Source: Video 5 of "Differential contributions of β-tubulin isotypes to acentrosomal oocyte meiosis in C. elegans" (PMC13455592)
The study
C. elegans oocytes build their meiotic spindles without centrosomes. The germline makes two β-tubulin isotypes, TBB-1 and TBB-2. The authors use strains with altered isotype composition, with fixed and live imaging, to ask what each isotype does in spindle assembly and function.

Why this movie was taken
It is one of three matching live recordings (control, TBB-2-only, TBB-1-only) of oocytes inside the uterus of immobilised young adult hermaphrodites at 20°C. This one is TBB-2-only: the tbb-1 gene was edited to code for TBB-2, so both genes produce TBB-2. GFP::TBA-2 (α-tubulin, green) marks microtubules; mCherry::H2B (histone, magenta) marks chromosomes. Filming was set up on oocytes that had not yet ovulated. Single panel, spinning disk confocal; each frame is a maximum projection of a z-stack with 2 µm steps, one frame every 12 s, 124 frames, no printed clock. Focus was adjusted by hand during filming. Scale bar 5 µm.

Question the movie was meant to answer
How do the microtubules and chromosomes of an oocyte look and move over time when TBB-2 replaces TBB-1?

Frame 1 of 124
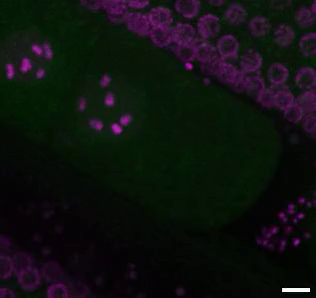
The cell to follow is the oocyte next to the spermatheca, first in line for ovulation. It still appears to be in diakinesis of meiosis I: six condensed bivalents, the full *C. elegans* complement, lie scattered over about 9 µm, as expected in a large oocyte nucleus. GFP::TBA-2 is diffuse in the cytoplasm, with no spindle or microtubule cage around the chromosomes. A faint nuclear haze, probably unincorporated H2B, suggests the envelope is intact or only beginning to fail, though this projection cannot settle that. The nucleus sits at the end away from the spermatheca, as is typical near maturation.

The next oocyte behind it also holds separate bivalents. The compact H2B spots beyond the first oocyte are probably sperm in the spermatheca, and the ring-like nuclei alongside belong to the less mature germline.

In wild type, sperm signals trigger maturation. The envelope breaks down, the oocyte is ovulated and fertilised, and microtubules assemble around the chromosomes without centrosomes. Motors and crosslinkers then sort them into a bipolar spindle that segregates homologues into the first polar body. Here every germline β-tubulin should be TBB-2, so the movie tests whether this isotype alone supports that sequence.

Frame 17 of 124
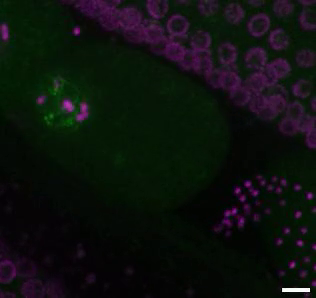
The oocyte has begun building its meiosis I spindle. Soluble GFP::TBA-2 first becomes enriched throughout the nuclear volume as a smooth haze around the bivalents, implying that the envelope now lets tubulin in. A trace of this haze is already visible by frame 4, whereas the next oocyte's nucleus lacks it, so the envelope was probably already failing when filming began.

Polymer appears abruptly after about two minutes of haze: a short tuft lies beside the bivalents at frame 14, and within 36 s fibres and bright clumps form a loose cage, mostly around the edge of the former nucleus. With no centrosomes, this pattern suggests local nucleation at many sites, perhaps helped by envelope remnants and the concentrated tubulin. The bivalents remain scattered and no poles are visible, so sorting and bundling lie ahead.

The oocyte has not yet ovulated. TBB-2 as the only intended germline β-tubulin therefore permits initial microtubule assembly, though normal timing needs the control.

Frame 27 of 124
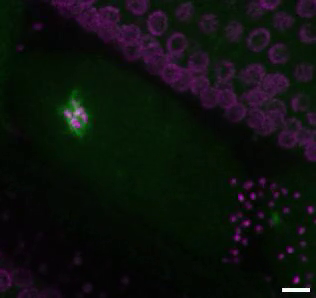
The oocyte is drawing its loose microtubule cage into a compact early spindle and carrying the bivalents inward with it. Over two minutes the chromosome group shrinks from about 9 to 5 µm across, with much of the gathering done by frame 24. Fibres that had mostly outlined the former nucleus now fill the spaces between bivalents as a denser network, so crosslinking and motor-driven sliding are probably consolidating it, alongside further polymerisation.

By frame 27 the array tapers at two opposite ends, with at least one extra projection at the side. This looks like several forming poles, not a finished bipolar spindle; in wild type, KLP-18 and its partners sort minus ends outward and the early poles later coalesce. The bivalents are clustered but not yet aligned.

The oocyte's front also becomes longer and less rounded and reaches toward the sperm, which spread out, so ovulation is probably starting. TBB-2 alone therefore supports compaction and early pole formation here; bipolarity remains untested.

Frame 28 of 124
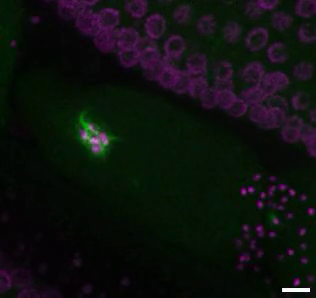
The oocyte is now moving toward the spermatheca, carrying its half-built spindle along. In 12 s the whole chromosome-microtubule assembly shifts about 5 µm in that direction, while the neighbouring germline nuclei move far less. The oocyte's flank also draws away from the germline, leaving a wider dark gap, and the nearest sperm are displaced slightly forward. This fits contraction of the gonadal sheath around the oocyte as ovulation proceeds, rather than the spindle travelling through a stationary cell. Entry into the spermatheca is not yet evident.

The assembly holds together during the move, so the bivalents already seem mechanically linked by the network. It also appears tilted, probably turned by cytoplasmic flow. A thick, curved bundle extends from one end and a thin spike from the side, supporting the multipolar reading; their greater clarity may partly reflect focus. At least five bivalents are distinguishable, still clustered and unaligned.

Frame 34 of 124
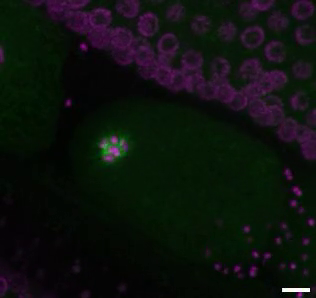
The oocyte breaks away from its neighbour and pushes into the sperm-filled spermatheca. Release is abrupt: within 12 s the trailing end pulls in by several micrometres and rounds up, while later movement is slower. Sperm end up in an arc around the leading end, so entry is well under way, probably driven by sheath contraction. Fertilisation cannot be judged here. The next oocyte advances by roughly 9 µm toward the vacated space.

The spindle also loses its stretched shape. Its curved bundle shortens as the trailing end rounds up and is gone by frame 30, leaving a compact rosette with short microtubule tufts radiating from it. That timing suggests the bundle was partly drawn out by cytoplasmic shear, so it was weaker evidence for a pole than I proposed. The bivalents now form a rough ring around a bright centre, either because microtubules are rearranging them or because the spindle has turned more end-on. Bipolarity therefore remains unresolved, but this TBB-2-only network survives ovulatory forces with its chromosomes still gathered.

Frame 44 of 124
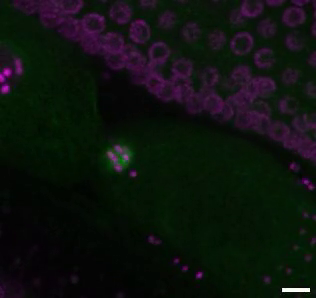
The spindle is condensing and apparently starting to organise its bivalents along a shared direction. Over two minutes the radiating tufts give way to a smoother GFP::TBA-2 outline, and the irregular rosette, briefly wedge-shaped, becomes a compact cluster about 4–5 µm across. Several bivalents now look elongated and roughly parallel, with tubulin running between them, as expected if lateral bundles are orienting them along an emerging axis. Two distinct poles are still not visible, so bipolarity is unproven, and tilt could contribute to this view.

The spindle also lies closer to the oocyte's trailing end, possibly an early approach to the cortex, which in wild type depends on kinesin-1.

The oocyte moves deeper as sperm slip backward along its flank. The spot beside the spindle is more likely a sperm than a lost bivalent, since another passed close by earlier. The next oocyte advances about 7 µm; its bivalents sit in a tubulin-poor nucleus, so its envelope still excludes tubulin.

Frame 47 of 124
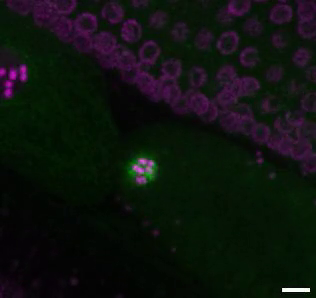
The oocyte keeps sliding into the spermatheca, carrying its spindle about 4–5 µm forward in 36 s, while sperm along both flanks slip backward past it. The spot beside the spindle goes with them, ending up behind the spindle and then out of view, which confirms a sperm, not a lost bivalent.

The spindle stays compact, about 5 µm across, and keeps the chromosome arrangement of frame 44. Several bivalents remain elongated, two-lobed and tilted the same way through frames 45 and 46, with tubulin running between them, and the same bodies can still be traced at frame 47 as they crowd together. Persistence while the cell is being moved supports a shared direction set by lateral microtubule bundles, though poles remain unresolved.

GFP::TBA-2 looks brighter and more continuous around the bivalents, but H2B brightens at least as much over the same frames. The spindle has therefore probably come into better focus, and this gives no good evidence of new polymerisation.

The next oocyte follows by about 3 µm, its nucleus still excluding tubulin.

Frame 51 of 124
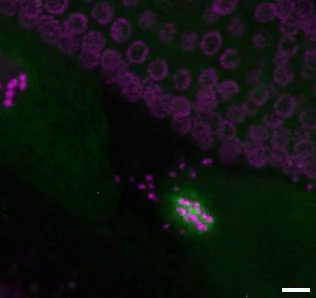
The oocyte is surging deeper into the spermatheca, probably nearing the end of entry. Its spindle advances only about 1 µm per frame at first, then about 3 µm, then 6 µm in the last 12 s. Sperm stream back along both flanks and collect behind the trailing end, while germline nuclei shift about 2–3 µm the other way. The sheath is therefore probably pulling the gonad over the oocyte.

The spindle stays compact, with changing rosettes of bivalents, until the fastest step. The chromosome array then appears stretched to about 8 µm, in rows parallel to the direction of travel with GFP::TBA-2 between them. Shear may have stretched it again, or lateral bundles may be aligning the bivalents. However, a cell moving this fast during one z-stack would also smear or duplicate chromosomes in the projection, so this is not yet evidence of an axis or of segregation. No poles are distinct.

The next oocyte still excludes tubulin from its nucleus, so the wave of envelope breakdown has not reached it.

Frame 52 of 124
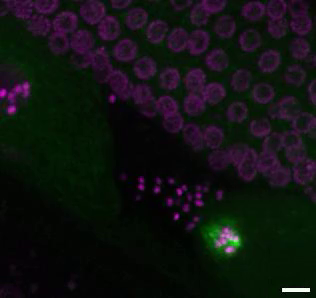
The oocyte makes another fast lunge along the sperm-filled tract, carrying its spindle about 8 µm in 12 s, while germline nuclei again slip about 2–3 µm the other way and the next oocyte barely moves. More sperm now gather behind the oocyte's trailing end, roughly 18 compared with about a dozen, as expected if the entering cell displaces them and the gonad is drawn back over it. Entry looks close to complete, though closure of the spermathecal neck is not visible.

The bivalents are back in a cluster about 5 µm across, with one slightly apart at the edge. The long parallel rows of frame 51 were therefore transient, probably mostly motion smear with perhaps some elastic stretch, and not a lasting axis. GFP::TBA-2 is uneven: dense between bivalents on the leading side, with a diffuse halo trailing behind. Flow, tilt or movement during the z-stack could produce this asymmetry, so it does not identify a pole.

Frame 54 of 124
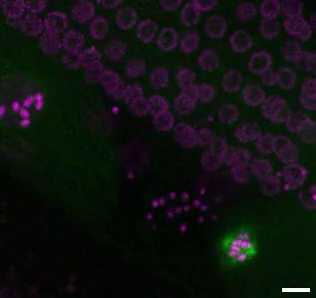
The oocyte's rapid advance is slowing: the spindle moves a little over 1 µm per 12 s, after the 8 µm lunge. Germline nuclei still slip nearly 1 µm per frame the other way, so the oocyte and the gonad are still sliding past each other by about 2 µm per frame. Sperm regroup as an oval cloud behind the oocyte, and the gap between this cloud and the spindle widens. The next oocyte now advances about 3 µm into the vacated space, so the tissues are probably resettling after the pull. That oocyte's round nucleus still excludes GFP::TBA-2, so its envelope remains intact.

As the motion eases, the spindle's diffuse trailing halo gives way to tubulin on both sides of the bivalents, supporting flow or motion as its cause. By frame 54 two brighter GFP::TBA-2 lobes flank a band of tightly packed bivalents, and the leading lobe has tapered slightly since frame 53. This could be an early bipolar axis with lateral bundles gathering the chromosomes, but the arrangement changes every frame and tilt could create it. TBB-2-only microtubules still hold the bivalents together, without convincing poles.

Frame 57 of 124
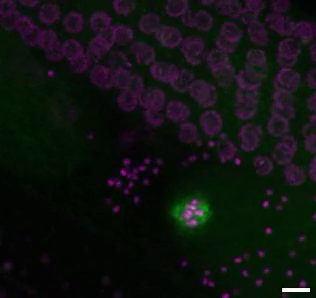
The oocyte is still advancing past the gonad, although more slowly. Up to frame 56 the spindle moves about 2 µm deeper while germline nuclei slip about 1.3 µm the other way. At frame 57 the field is recentred by about 17 µm, but spindle and trailing sperm end up about 4 µm deeper relative to the germline, so oocyte and sperm travel together as one unit, as expected if the tissue holding them is moving too. The new view shows sperm around the oocyte's leading end and flanks as well as behind it. This places it among the sperm, but no marker shows the spermathecal wall or valve, so spermatheca and uterus cannot be told apart; fertilisation cannot be judged either. The spindle stays nearer the trailing end.

The two-lobed spindle persists through this motion. GFP::TBA-2 remains dense on opposite sides of the bivalents through frame 57, spans about 7 µm and tapers toward the trailing side. This strengthens the case for an early bipolar axis, probably as motors and crosslinkers gather microtubule ends into two broad poles. The bivalents remain staggered between the lobes, passing from a C-shaped group to an elongated cluster, so alignment is incomplete. TBB-2-only microtubules therefore appear able to organise two sides, though focused poles are not yet clear.

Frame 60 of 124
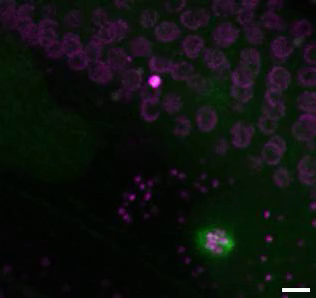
The oocyte makes a last advance: its spindle travels about 6–7 µm deeper relative to the nearly stationary germline in 24 s, then stops. The sperm behind it follow by about half as far and again spread through the space behind and beside it. Since its release at frame 28 the spindle has moved past the germline by more than the oocyte's own length, about 36 µm. Late entry into the spermatheca and passage on toward the uterus are therefore both possible. In wild type, entry takes about 30 s and exit begins five to six minutes after entry starts [PMC3650001], close to the timing of these last movements.

At frame 59 the focus shifts and all the bivalents leave the imaged depth, but the spindle has not disassembled. The faint GFP::TBA-2 streak that remains, nearly 6 µm long, lies roughly along the line joining the two lobes. It probably represents microtubules at the spindle's edge running lengthwise, modest support for the emerging axis.

By frame 60 the spindle is back, similar in size, with bivalents crowded into a block about 4 µm wide. A continuous GFP::TBA-2 shell surrounds them, brightest at a blunt leading corner; the opposite side is broader. TBB-2-only microtubules keep the chromosomes together, but focused poles and alignment remain unproven.

The bright, compact H2B body among the germline nuclei appears with the refocus, so it is not a new event; it may be an apoptotic germ cell.

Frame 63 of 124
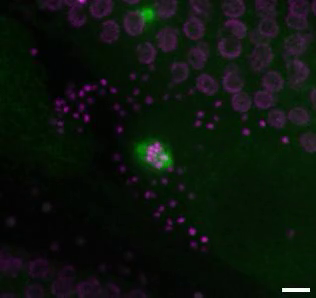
The oocyte is giving its meiosis I spindle a clearer two-sided form. At frame 61 a GFP::TBA-2 shell still wraps the clustered bivalents, but by frame 62 the array has lengthened to about 7.5–8 µm and tapers toward two opposite ends, with the bivalents in a band about 4–5 µm long lying roughly across it. This shape persists at frame 63, supporting the axis suggested at frame 57. Motor-driven sorting probably gathers microtubule ends outward while lateral bundles hold the bivalents between them, although tilt could add to the change. The ends are still broad and the bivalents staggered, so this is not yet a metaphase plate.

The oocyte itself is nearly still: at frame 63 germline, sperm and spindle shift together by about 20 µm, so the field was recentred. Its spindle lies near its sperm-lined trailing end. The compact GFP::TBA-2 body in the germline appears with a focus change at frame 61, so it is probably not newly formed.

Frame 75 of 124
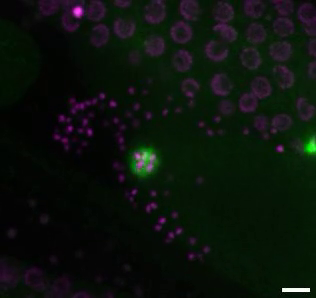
The oocyte's meiosis I spindle is probably shortening ahead of anaphase, perhaps while also turning. Through frame 68 two GFP::TBA-2 lobes still flank the bivalents, but the array contracts steadily from about 7.5 to 5 µm long while its width stays near 4 µm, so the lobes merge into a rounder outline. Total GFP::TBA-2 hardly changes, which argues for reshaping, not disassembly. In wild type the meiosis I spindle holds at about 8 µm, then shortens under control of the anaphase-promoting complex and rotates as it continues to shorten [PMC10775986]; the matching control spindle likewise goes from about 8 to 5.5 µm and becomes round in about three minutes. Tilt toward the viewer would give the same outline, and refocusing around frames 69–71 complicates the comparison.

The bivalents spread into separate, often elongated bodies, and from frame 73 to 75 they lie in two parallel rows about 1.6–2 µm apart with dense tubulin between them. The gap does not widen, so this is not segregation. The control shows similar rows well before its anaphase, so lateral microtubule bundles probably run between them.

The spindle also moves about 2 µm closer to the sperm-lined trailing margin, consistent with a cortical approach, which is kinesin-1-dependent in wild type. TBB-2-only microtubules keep the bivalents organised, but pole shape cannot be judged.

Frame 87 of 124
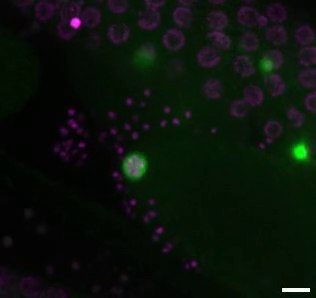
The oocyte keeps its shortened meiosis I spindle compact, makes it rounder and brings it closer to the cortex. The two bivalent rows are still recognisable at frame 80, with no wider gap, and then give way to a crowded rosette within tubulin by frame 85, as the chromosome cluster shrinks from about 4 to just over 3 µm. The GFP::TBA-2 outline goes from about 5.4 by 4.2 µm to a nearly round disc of about 4.7 µm with a smooth rim. The matching control and TBB-1-only spindles pass through the same round stage just before their homologues separate, so this is probably the end of pre-anaphase shortening, with rotation toward the cortex likely under way. Some tilt toward the viewer could contribute, and two separating sets would then overlap, so segregation cannot be judged.

The spindle also moves roughly 1.5 µm nearer the sperm-lined margin. At frame 78 the focus leaves the bivalents and shows many sperm spread over the oocyte's surface. The spindle's brief fading there is therefore not disassembly, and the sperm show the oocyte lies among them without distinguishing spermatheca from uterus. The diffuse GFP::TBA-2 bodies elsewhere come and go with focus, so they are not new spindles.

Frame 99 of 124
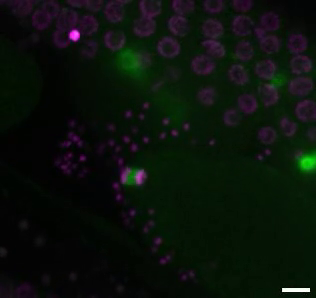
The oocyte has entered anaphase I and is pulling homologous chromosomes apart. The rosette resolves into two side-by-side sets by frame 91, about 1.5 µm apart with GFP::TBA-2 still around and between them. They part slowly at first, about 0.5 µm/min, then at about 1 µm/min from frame 95, reaching nearly 3 µm by frame 99. One set faces the sperm-lined cortex, the other the cell interior, placing the first where a polar body would form, although no extrusion is visible.

During the slow phase the whole GFP::TBA-2 array still shrinks and its signal outside the sets fades, until by frame 99 tubulin is concentrated between them. This resembles wild type, where chromosomes first move poleward on a shortening spindle (anaphase A) and microtubules elongating between the homologues then push them apart (anaphase B) [PMC10775986]. The sets separate roughly perpendicular to the margin, as expected after the dynein-dependent rotation known from wild type.

No lagging chromosome is evident, though projection could hide one. TBB-2-only microtubules therefore support bipolar segregation here, even though sharply focused poles were never clearly seen.

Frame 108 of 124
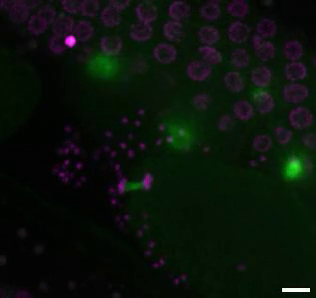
The oocyte is continuing anaphase I, and its central spindle is lengthening and thinning as the homologue sets part. The gap between them widens steadily from nearly 3 µm to about 4.7 µm, roughly 1 µm/min and close to the earlier rate. The outer set stays beside the sperm-lined cortex while the inner one travels deeper, so most of the elongation carries the retained chromosomes inward. The cortex may be holding the outer set in place.

GFP::TBA-2 remains confined between the sets, narrowing from a block about 3 µm wide to a slender rod of about 1.5 µm. Microtubule loss at the edges, with sliding and bundling of the rest, could explain this. In wild type, the polar body's contractile ring also squeezes the midzone, but neither ring nor extrusion is visible here.

Both sets stay compact, without an evident lagging chromosome or chromatin bridge. TBB-2-only microtubules therefore sustain anaphase elongation as well as its onset.

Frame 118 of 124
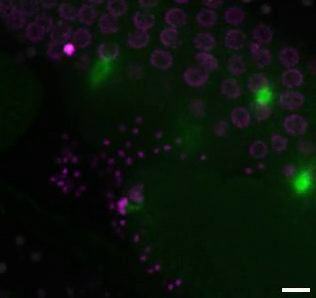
The oocyte has probably finished elongating its anaphase I spindle and is dismantling the central microtubules as it moves toward telophase. The homologue sets reach about 4.8 µm apart at frame 110, then their projected separation shrinks to roughly 3.2 µm by frame 118. Meanwhile the straight GFP::TBA-2 rod thins and fades to a weak, curved remnant that stays attached at the outer set but leaves the line between the sets. The outer set slides about 3 µm along the sperm-lined margin while the inner one drifts back toward it, so the axis tilts by roughly 30°. A midzone losing microtubules could bend and let both sets shift. The matching control shows a similarly curved, fading midzone followed by approaching sets, so this is not special to TBB-2-only oocytes. The inner set also dims and blurs, so tilt out of the imaged depth probably contributes; this is not evidence that the homologues are rejoining.

The outer set stays compact. In wild type it would enter the first polar body, while the retained set organises the meiosis II spindle; here neither extrusion nor a new spindle is visible.

The GFP::TBA-2 body brightening between germline nuclei at frame 113 probably reflects focus, as another body changes shape simultaneously.

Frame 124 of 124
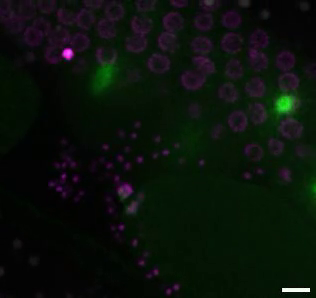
The oocyte has finished dismantling its anaphase I midzone, and the tubulin left over now lies with the chromosomes. The projected gap between homologue sets narrows to about 2 µm by frame 120. Their axis then turns sharply within 24 s, mainly because the outer set slides nearly 3 µm back along the sperm-lined margin while the inner one hardly moves, and they end about 3.4 µm apart. With no stiff midzone left, cytoplasmic or cortical movement could swing them this way, which supports bending or tilt over rejoining. Identity is less secure after this close passage, but the brighter set beside the sperm is probably still the outer one.

By frame 124 its H2B surrounds a GFP::TBA-2-containing centre, and tubulin also overlaps the other set. The signal at the outer set is probably midzone remnant: the last curved piece was attached there, and a similar remnant stays with the outer set in the control recording. The control goes on to gather a tubulin cloud around its inner set, as expected for early meiosis II, so the tubulin over the inner set here could be the start of that. No polar body boundary or meiosis II spindle is visible, so TBB-2 alone is shown to support meiosis I segregation, but extrusion remains unseen.

Two bright GFP::TBA-2 bodies slide past nearly stationary germline nuclei, so they probably belong to another tissue layer, and focus alone does not explain their changes.

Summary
The oocyte builds a spindle around its chromosomes without centrosomes, while ovulation moves the whole cell. Tubulin filled the failing nucleus before polymer appeared at about 2.6 min (frame 14). A loose cage formed by 3.2 min, then gathered the six bivalents from about 9 to 5 µm by 5.2 min, probably through motors and crosslinkers. The oocyte moved in among the sperm in bursts from about 5.4 to 11.8 min, ending either in the spermatheca or beyond it, and its spindle deformed but kept the bivalents together. Two broad tubulin lobes appeared around 10.6 min, and a clearer tapered array of about 7.5 µm by 12.2 min. This shortened to about 5 µm by 15 min and stayed compact and round to 17.2 min (frame 87) as it neared the cortex. Homologue sets were resolved by 18.0 min and reached about 4.7 µm apart by 21.4 min, slowly then faster, with microtubules increasingly confined between them. The midzone then thinned, bent and vanished, and the sets swung closer. At 24.6 min tubulin overlapped both sets; neither polar body extrusion nor a meiosis II spindle was recognisable.

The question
The movie answers this partly. In this oocyte, TBB-2-only microtubules form a cage (frames 14–17), gather bivalents (24–27), organise a two-sided array (54–63), shorten it (63–87), and separate homologues while becoming a midzone (91–108). No lagging chromosome or chromatin bridge is evident. The midzone is dismantled by frames 118–124. The matching control and TBB-1-only recordings pass through the same stages, including the round pre-anaphase spindle. First polymer to visible homologue sets takes about 15 min here, about 20 min in the control and about 17 min in TBB-1-only, and the longest spindle is about 7.5 µm here against 8–9 µm in both others. With one oocyte each, and tilt, cell movement, refocusing and 2 µm z-steps in play, these differences cannot be assigned to the isotype. Sharply focused poles and a clean metaphase plate were never seen here, but that is not proof of a defect. The movie cannot separate isotype identity from total β-tubulin dose, and extrusion remains unanswered.

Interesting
1. Tubulin haze preceded visible polymer by about two minutes, then fibres spread within 36 s (frames 4–17). The control shows haze before polymer too. Nucleation may await a tubulin threshold or a regulatory switch. The sequence is fairly certain, its cause speculative. Test: image an envelope marker with EBP-2, and vary tubulin or γ-tubulin levels.

2. The early spindle changed shape during ovulation yet kept its bivalents gathered (frames 28–34, 51–54), so the network may be elastic or quickly remodelled. Cohesion is clear, but deformation is partly confounded by motion and focus. Test: compare faster volumetric imaging across the isotype strains, with KLP-18 or crosslinker depletion.

3. During anaphase the outer set stayed near the cortex while the inner one moved inward; once the midzone bent and faded, the outer set slid about 3 µm along the margin and back, and the sets swung closer (frames 99–124). The control's midzone also bends before its sets approach. The cortex may hold the outer set against the margin and the midzone may act as a strut. Asymmetry is moderately certain; the mechanism is a guess. Test: add membrane and contractile-ring markers, and cut the midzone by laser earlier.

